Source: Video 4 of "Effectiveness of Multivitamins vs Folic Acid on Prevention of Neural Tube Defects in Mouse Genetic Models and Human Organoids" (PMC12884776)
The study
The authors grow human iPSC-derived neural tube-like organoids (elliptical neuroepithelium around a single lumen, apical side facing the lumen) and use mouse mutants to compare folic acid alone with folic acid-containing multivitamins/minerals.

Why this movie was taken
It is one of a set filmed in control, folic acid (FA), multivitamin/mineral or inositol media. This one is FA alone (label "FA"; about 10 µM final, roughly twice that of regular medium), in an organoid without the GCN5 deletion used elsewhere. Green is H2B-EGFP, a tagged histone that marks nuclei and chromosomes, in the WTC iPSC line. Live spinning-disc confocal imaging between induction days 5 and 6; about 5 slices, 2.5 µm apart, per time point (whether frames are single slices or projections is not stated). Single panel, one frame every 3 min, clock 00:00:00 to 02:57:00 (h:min:s). Scale bar 15 µm.

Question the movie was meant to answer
How many cells divide in the organoid during about 3 h in folic acid-alone medium, for comparison with the other media?

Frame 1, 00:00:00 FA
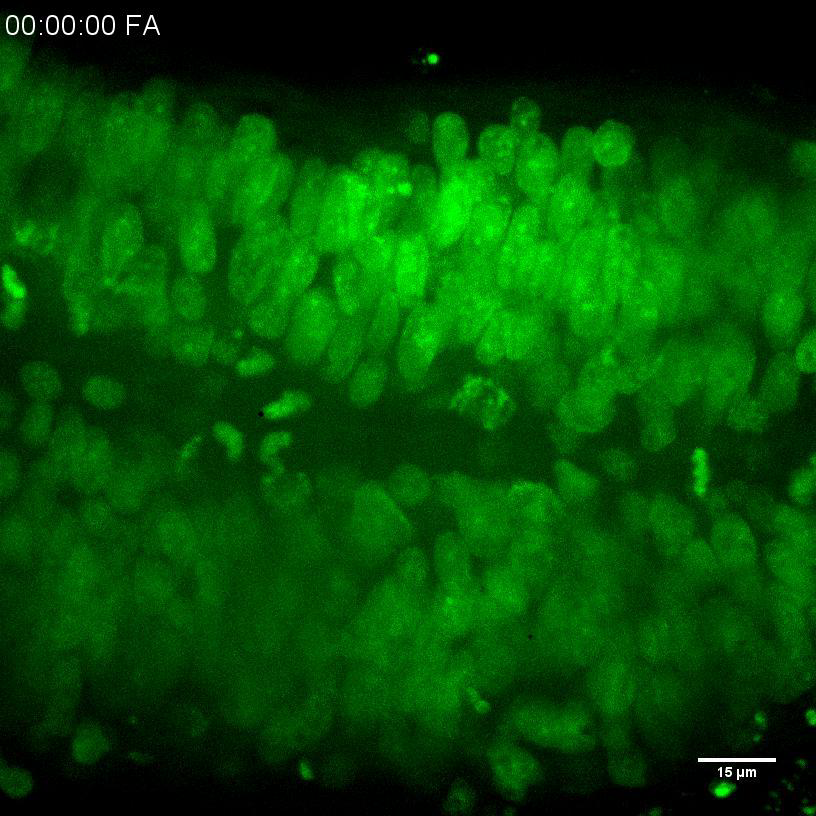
This organoid is a tube-like neuroepithelium cut lengthwise: two walls of progenitors face each other across a narrow lumen, apical sides inward. Each wall is pseudostratified, with elongated nuclei packed at many depths and mostly aligned along the apicobasal axis, although each cell is probably one tall cell spanning the wall. In such epithelia, interkinetic nuclear migration brings nuclei to the apical surface for mitosis, and daughter nuclei then move back basally. H2B-EGFP sits in chromatin, so it reports both nuclear position and chromosome condensation; membranes and spindles are not seen.

The tissue is already proliferating, with most nuclei in interphase and the clearest mitotic figures lining the lumen, as apical division predicts. One apical cell in the upper wall has its chromosomes gathered into a broad ring with no smooth nuclear outline, either prometaphase or a metaphase plate seen tilted. Farther along, a compact bar standing across the lumen's axis looks like an edge-on metaphase plate; its spindle would lie along the epithelium, favouring side-by-side daughters. Several short, dense chromatin bodies near the lumen's other end may be anaphase or telophase sets, but one frame cannot pair them. Bright fragments outside the basal surface are probably dead-cell remnants.

The next three hours will test how many cells divide in folic acid alone; judging its effect requires the other media.

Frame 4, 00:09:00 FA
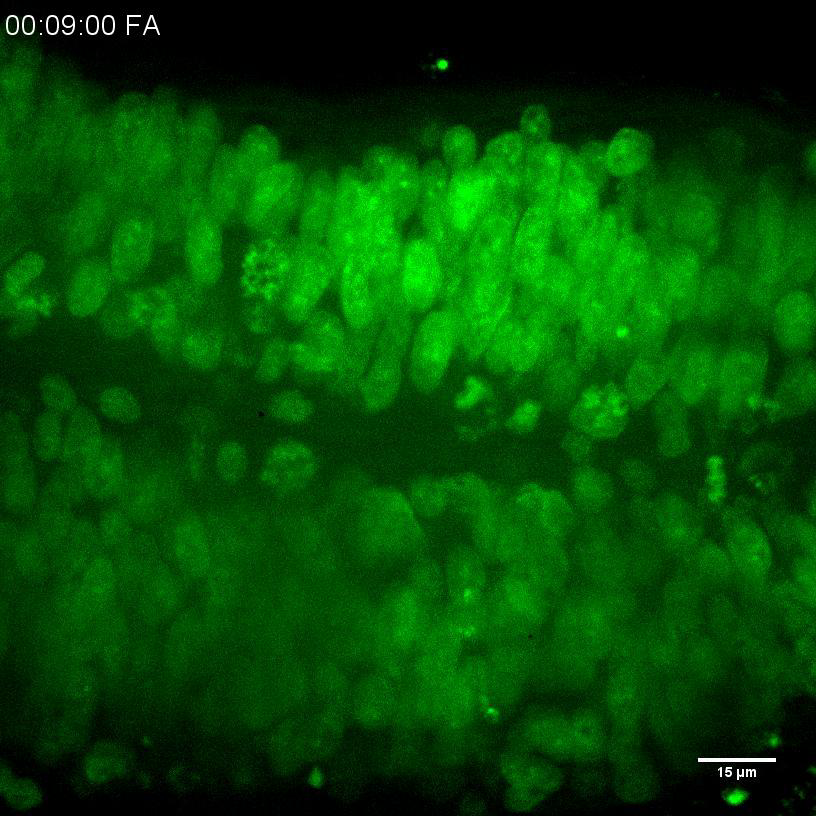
One progenitor at the lumen has divided: its chromatin split within three minutes into two compact masses roughly 12 µm apart, which then separated no further. Such a fast, early burst fits anaphase, when cohesin is cleaved and the spindle pulls sister chromatids apart. The ring must therefore already have been a tilted metaphase plate, or very nearly one. The sets moved mainly along the epithelium, so both daughters probably start out apical.

Other cells are at different stages. A neighbouring apical nucleus went from smooth to coarsely clumped, as at the start of prophase, although it has no separate chromosomes yet. A nucleus deeper in the same wall also became thread-like, perhaps condensing before it reaches the lumen, as in other pseudostratified epithelia. Some dense bodies across the lumen paled and rounded, supporting telophase and nuclear re-formation, though their sisters cannot be paired. The edge-on plate stays unsplit, probably awaiting checkpoint release. Division is clearly asynchronous.

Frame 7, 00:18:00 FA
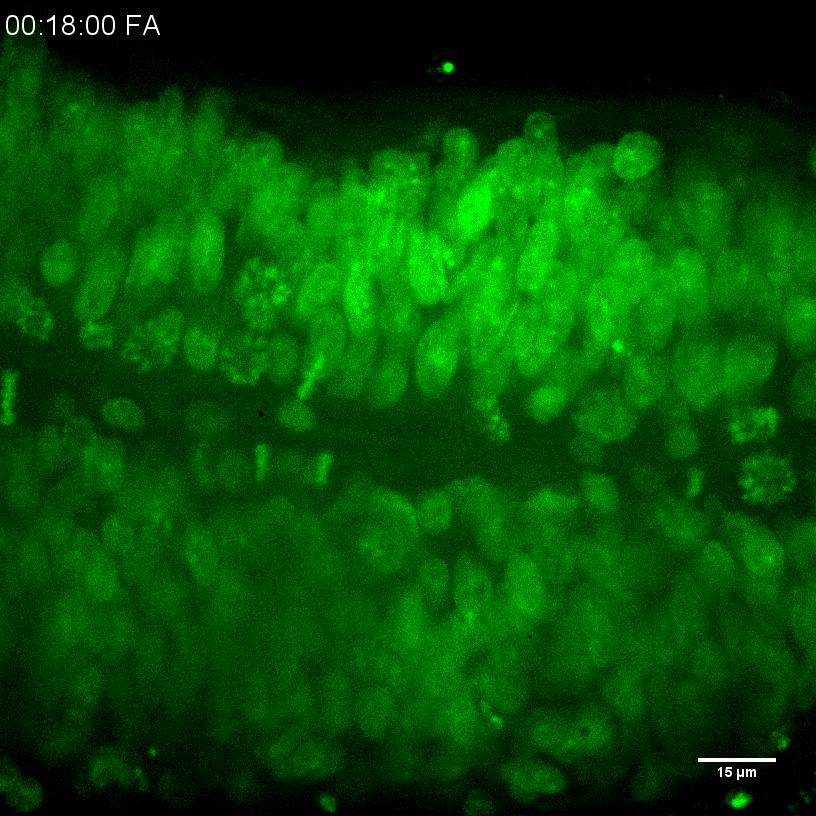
A progenitor on the lower side of the lumen has gone through anaphase. Its mottled chromatin became a plate within three minutes, opened into a boxy outline, either a tilting plate or early sister separation, and then resolved into two parallel bars about 12 µm apart. The spindle pulls sisters apart along the epithelium, so both daughters probably keep an apical position, as in the first division. In that earlier pair, at least one daughter has become paler, smooth and oval, fitting telophase and nuclear re-formation.

More cells are entering mitosis along the lumen: clumped nuclei line the upper apical surface, one cell there now has a slanted plate, and a rosette near the lumen's far end suggests prometaphase or a plate seen from its pole. The deeper condensed nucleus still lies short of the lumen.

The coarsely clumped apical nucleus has paled without forming a plate, so it probably did not go on into mitosis, or it left the plane. The original edge-on plate shortened and shifted by about 4 µm along the epithelium without a visible sister set, so it may have divided or tilted.

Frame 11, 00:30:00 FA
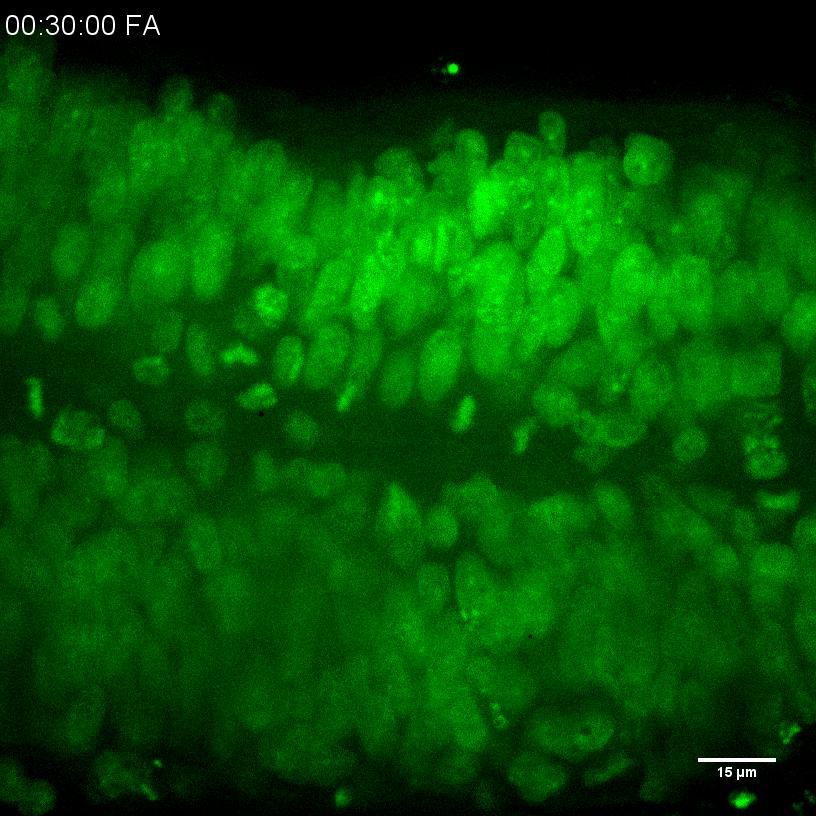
Progenitors entered anaphase in quick succession. A clumped figure at the upper apical surface drew into a plate by 00:21 and split by 00:24; its sister sets now lie about 12 µm apart along the lumen, fitting another side-by-side division. At the lumen's far end, the rosette opened into two facing lines by 00:21, and by 00:24 these were bars nearly 11 µm apart, one on each side of the lumen's axis. The cell beside it also separated by 00:30 into two ragged masses about 6 µm apart on a similar axis. If the apical surface curves round there, both could still be divisions within the epithelium.

In the upper wall, tangled chromosomes resolved by 00:27 into two compact masses about 9 µm apart, one nearer the lumen. This spindle probably lay oblique, so not every division keeps both daughters equally apical, though the axis alone does not reveal fate.

The previous pair across the lumen has paled and rounded, fitting chromosome decondensation and nuclear re-formation within about 12 minutes. The deeper condensed nucleus has become more compact while still short of the lumen, supporting mitotic entry before full apical arrival. The slanted plate may also have divided, since two bars flank its former site.

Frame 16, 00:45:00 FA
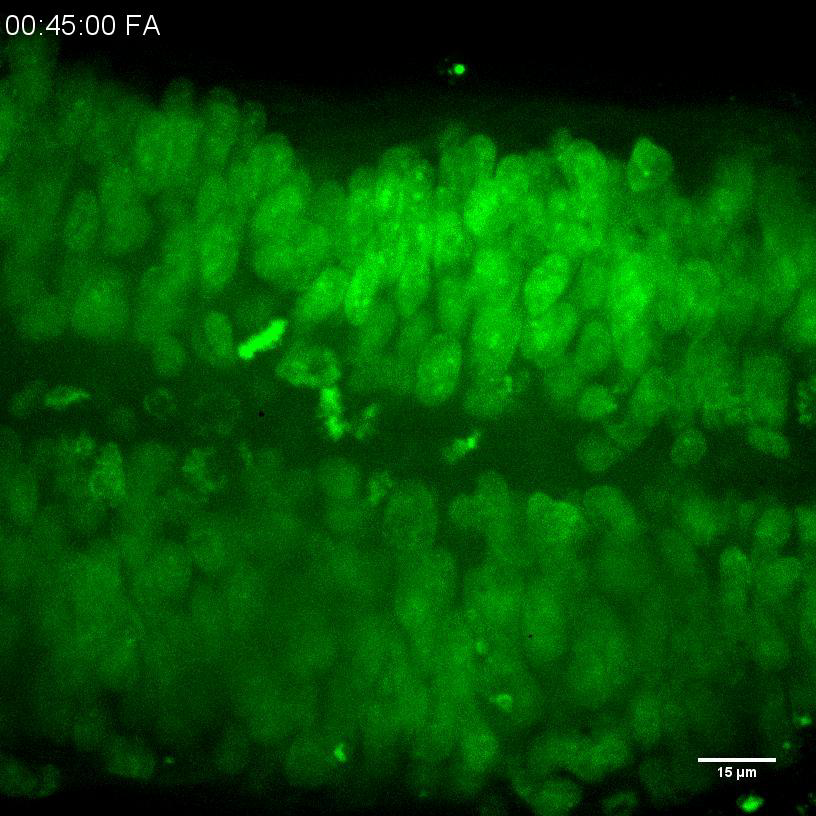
The deeper progenitor in the upper wall has reached metaphase. Its clumped chromosomes opened into a ring and rosette by 00:39, a typical prometaphase arrangement, then aligned into a sharp plate by 00:42. By 00:45 the plate had turned by about 35°, probably as motor pulling on astral microtubules rotated the spindle; plate orientation also varies before anaphase in human cerebral organoids (PMC5110243). The spindle axis inferred from the plate is now more apicobasal than before, but has yet to be fixed by anaphase. The cell remains near, but not at, the lumen, so apical arrival was not needed for alignment.

At the lumen's near end another progenitor divided: its ring of chromosomes, already condensed by 00:27, was still whole at 00:42, but by 00:45 two sister bars lay about 10 µm apart across the lumen's axis. Beside the deeper cell, one apical nucleus coarsened, consistent with mitotic entry, and another cell's chromosomes gathered into a ragged plate with loose chromatin alongside, probably late prometaphase. Across the lumen, further nuclei look clumped, possibly prophase.

The sister sets formed around 00:24–00:27 dimmed over 00:33–00:39. Some ended as pale ovals, fitting decondensation, while others faded out of the plane, so counts from this movie are incomplete.

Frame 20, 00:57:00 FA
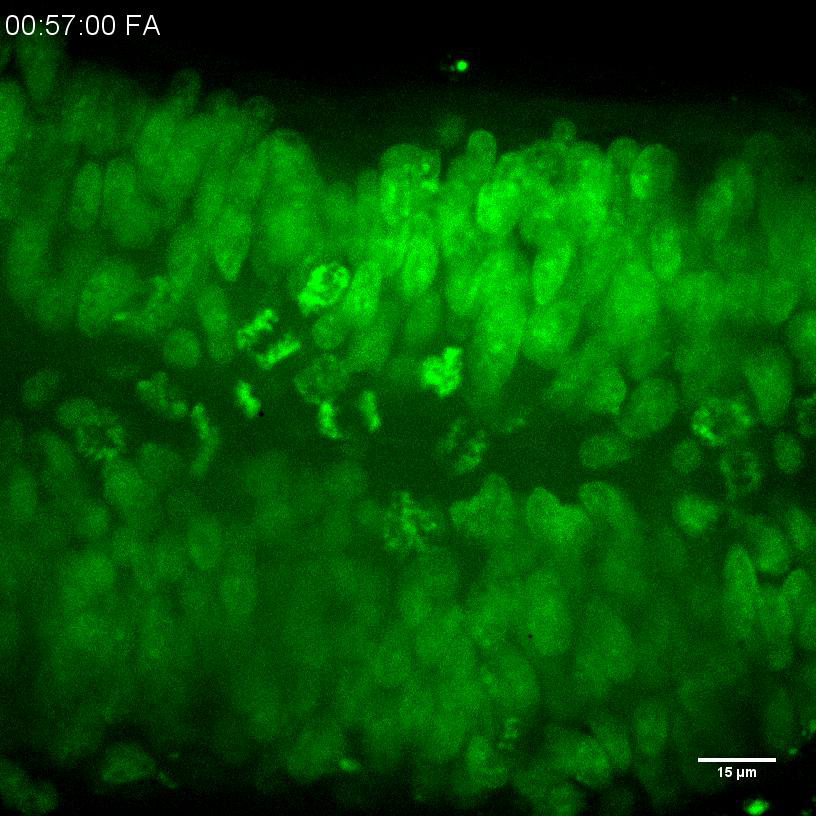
The deeper upper-wall progenitor has entered anaphase at least 12 minutes after its plate first formed. Its plate kept turning, showing a broad speckled face at 00:48, and by 00:57 two facing sister sets had parted by about 6–7 µm. One lies nearer the lumen, so the spindle fixed obliquely after rocking, and chromosomes segregated before full apical arrival.

At the lumen, the ragged plate tightened, then split between 00:54 and 00:57 into bars about 8–9 µm apart along the epithelium. A bar seen beside it earlier faded before the split, so it was probably another cell's. Nearer the lumen's end, a ring of chromosomes at 00:54 gave way by 00:57 to a bright bar and a fainter partner about 10 µm apart, probably another division. A third plate now shows two clumps, possibly early anaphase or tilting.

New cells are entering mitosis. A nearby upper-wall nucleus went from smooth to prometaphase-like clumps in about nine minutes, probably with envelope breakdown. Another, deeper one condensed, and a lower-wall nucleus opened into scattered threads.

The coarsened apical nucleus noted at 00:45 has stayed pale without progressing, so mitotic entry there is doubtful.

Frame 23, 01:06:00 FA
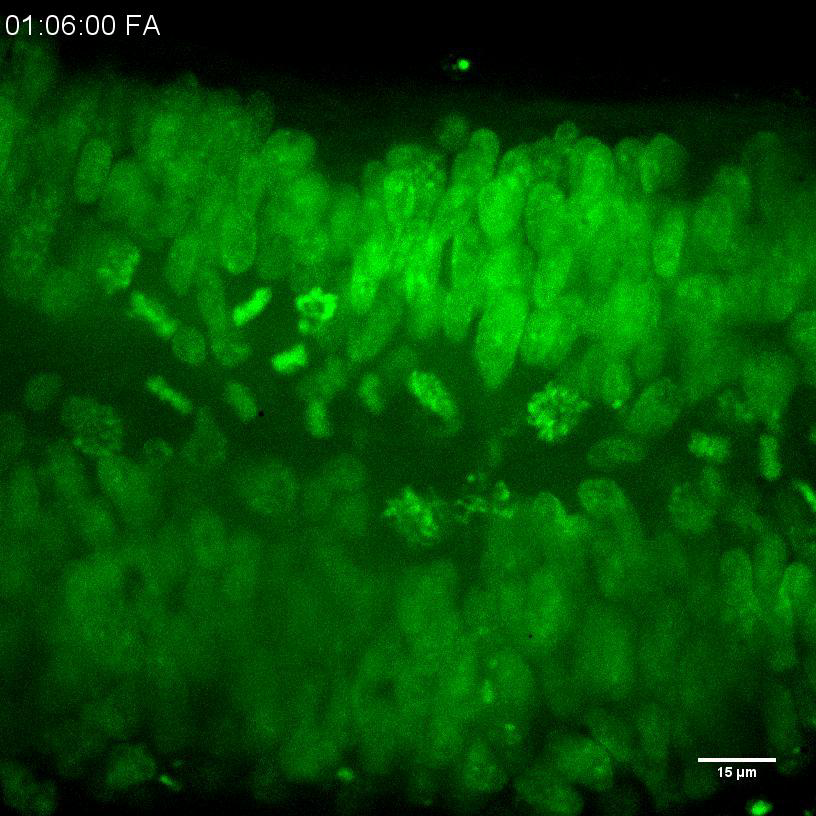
Segregation outpaces the rest of mitosis here. In the obliquely dividing upper-wall progenitor, sister sets doubled their separation to about 12 µm by 01:00, then barely moved, suggesting that rapid anaphase elongation had ended. The side-by-side pair at the lumen also reached about 12 µm, and its chromatin has since paled, fitting telophase decondensation. The two-clump plate was early anaphase: faint bars flanked its site at 01:00. A ring near the lumen's far end also gave way to two bars about 12 µm apart along the epithelium, probably another division.

Other cells are aligning chromosomes. The clumped upper-wall nucleus became a rosette, then a plate by 01:03, whose broader face now suggests tilting. Its deeper neighbour moved slightly toward the lumen and formed a ring, with loose chromatin probably not yet congressed.

In the lower wall, the thread-like nucleus remains in prometaphase, while an adjacent smooth nucleus gave way to scattered clumps. That may be mitotic entry, but death or a focus change remains possible. A large rosette near the upper apical surface probably came into focus already condensed.

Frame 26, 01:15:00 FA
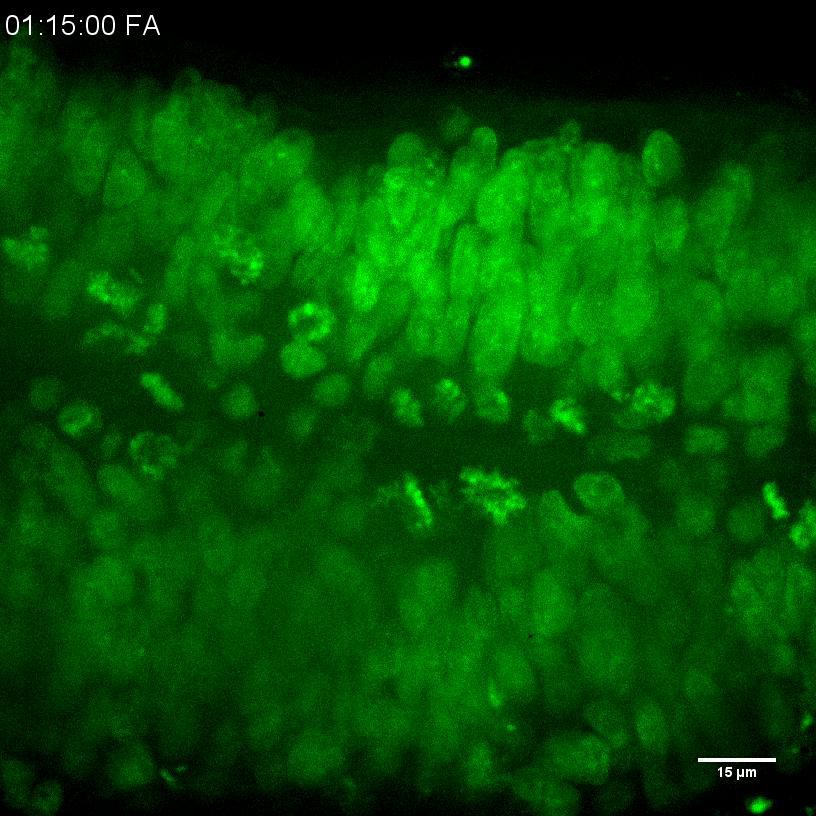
The lower wall's scattered clumps now prove to be chromosomes entering mitosis, resolving my earlier doubt about death: they gathered into a rosette by 01:09 and a broad, ragged plate by 01:15. Its thread-like neighbour formed a plate by 01:09 but has not split. Loose chromatin beside that plate may be uncongressed chromosomes, which would keep the spindle checkpoint active.

In the upper wall, the tilting apical plate sharpened at 01:09, turned to a broader face, then gave two masses about 8 µm apart along the epithelium by 01:15, probably anaphase. The large rosette broke into clumps nearby, but crowding prevents secure sister pairing. The deeper ring has persisted, either in prometaphase or as a plate seen from its pole.

The oblique division's lumen-side daughter is now smooth and rounded, and the far-end pair has paled, fitting nuclear re-formation. Meanwhile, a smooth oval nucleus well short of the lumen became coarsely clumped within six minutes, further evidence that condensation can precede apical arrival.

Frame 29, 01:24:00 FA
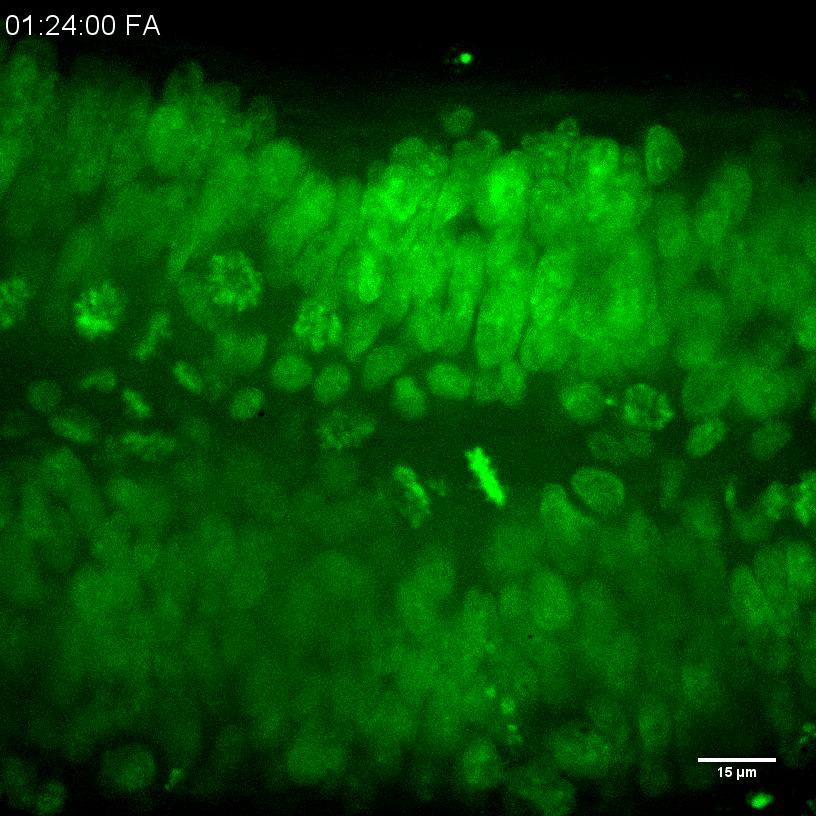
Mitosis is running to completion in some progenitors while others are held before anaphase. In the upper wall near the lumen, a plate split by 01:18 into sister sets that reached about 12 µm apart by 01:21 and then stopped, on an axis oblique to the lumen. Close by, a ragged plate lying flat along the epithelium split in the same interval, and its bars also reached about 12 µm apart by 01:21, but one lies deep and one near the lumen, so this spindle was much nearer apicobasal. Elsewhere at the apical surface, dense post-anaphase masses paled into smooth oval nuclei within nine minutes, fitting decondensation and supporting the division I inferred at 01:15.

In the lower wall, the ragged plate tightened into a sharp one by 01:24, so congression is probably complete. Its neighbour has stayed unsplit for at least 15 minutes with loose chromatin beside it, consistent with a checkpoint delay, though a nearby cell's chromatin could contribute.

Two deeper upper-wall cells formed bars that opened into broad rosettes, probably as their plates turned face-on; one was the oval nucleus that condensed short of the lumen, now somewhat closer to it. The long-lived ring there has become a clumpier rosette but still shows no anaphase.

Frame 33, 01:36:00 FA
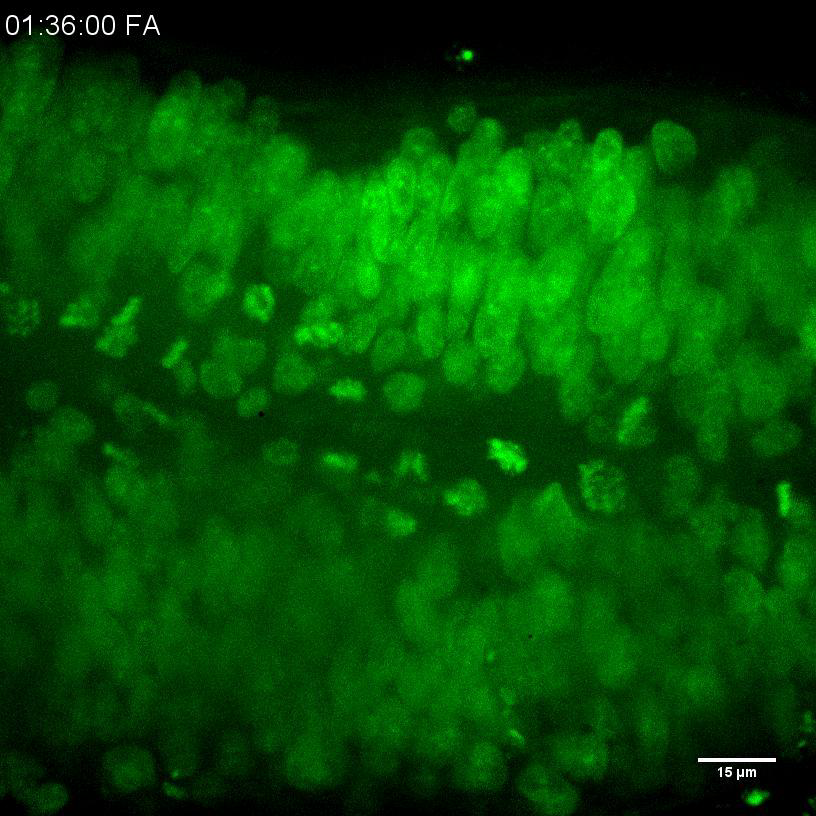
A wave of anaphases has released cells that had been waiting at metaphase, presumably as each satisfied its own spindle checkpoint. In the lower wall, the plate with loose chromatin split by 01:30, about 21 minutes after forming, so its hold was temporary; its sister sets reached 12–13 µm apart, one almost directly deeper than the other, so this spindle was close to apicobasal. Its sharp-plated neighbour, although aligned later, divided by 01:33 on an oblique axis, with sets about 12 µm apart.

A mottled cell at the lumen also split, its sets now 13–14 µm apart across the lumen's axis. It may sit on the curved apical surface seen face-on, which would make this still a division within the epithelium.

In the upper wall, one plate gave two parallel bars about 12 µm apart, and the adjacent rosette split by 01:30 into two masses that reached about 10 µm apart. The long-lived ring cell still shows no clear anaphase, more than half an hour after its chromosomes condensed.

Entry continues: a smooth lower-wall nucleus condensed into clumps within six minutes, probably prometaphase. Farther along the upper apical surface, a rosette aligned into a plate by 01:27 and remains unsplit.

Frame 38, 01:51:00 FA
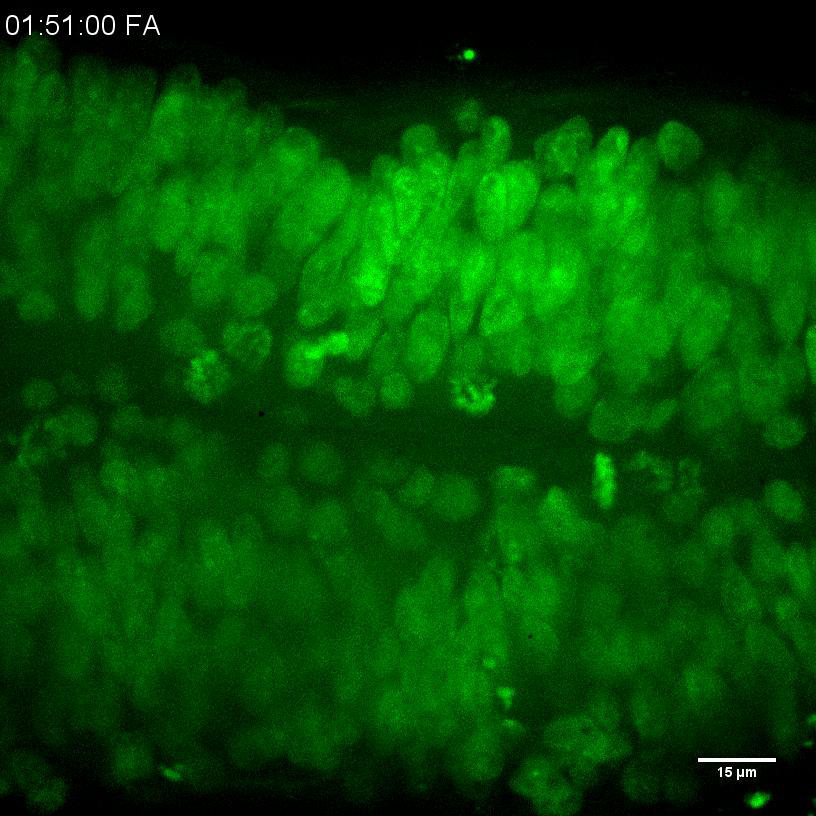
The synchronous-looking wave of anaphases is giving way to nuclear re-formation while other progenitors enter mitosis. Near the lumen, the sister sets from the last burst paled into smooth ovals within about 15 minutes, fitting chromosome decondensation. The oval cell that had condensed deep in the upper wall shrank from a broad rosette to a disc roughly half as wide and then paled to a smooth nucleus by 01:42; the disc was probably one sister set seen end-on, with its partner outside the imaged depth.

In the upper wall, the plate that had aligned by 01:27 split by 01:39–01:42 into bars about 12 µm apart along the epithelium; smooth nuclei now occupy that area. Opposite it, the clumped lower-wall nucleus formed a wheel-like rosette, then an edge-on plate by 01:48. Its spindle now probably lies along the epithelium, though anaphase has not begun.

Another upper-wall nucleus coarsened at 01:42, followed by a rosette at the lumen by 01:45, suggesting late apical movement during prometaphase. A second rosette has appeared nearby. At the site of the long-lived ring, condensed chromatin dimmed around 01:39 but was a bright bar again at 01:51, still without sister sets, so it may remain before anaphase, drifting in and out of the plane.

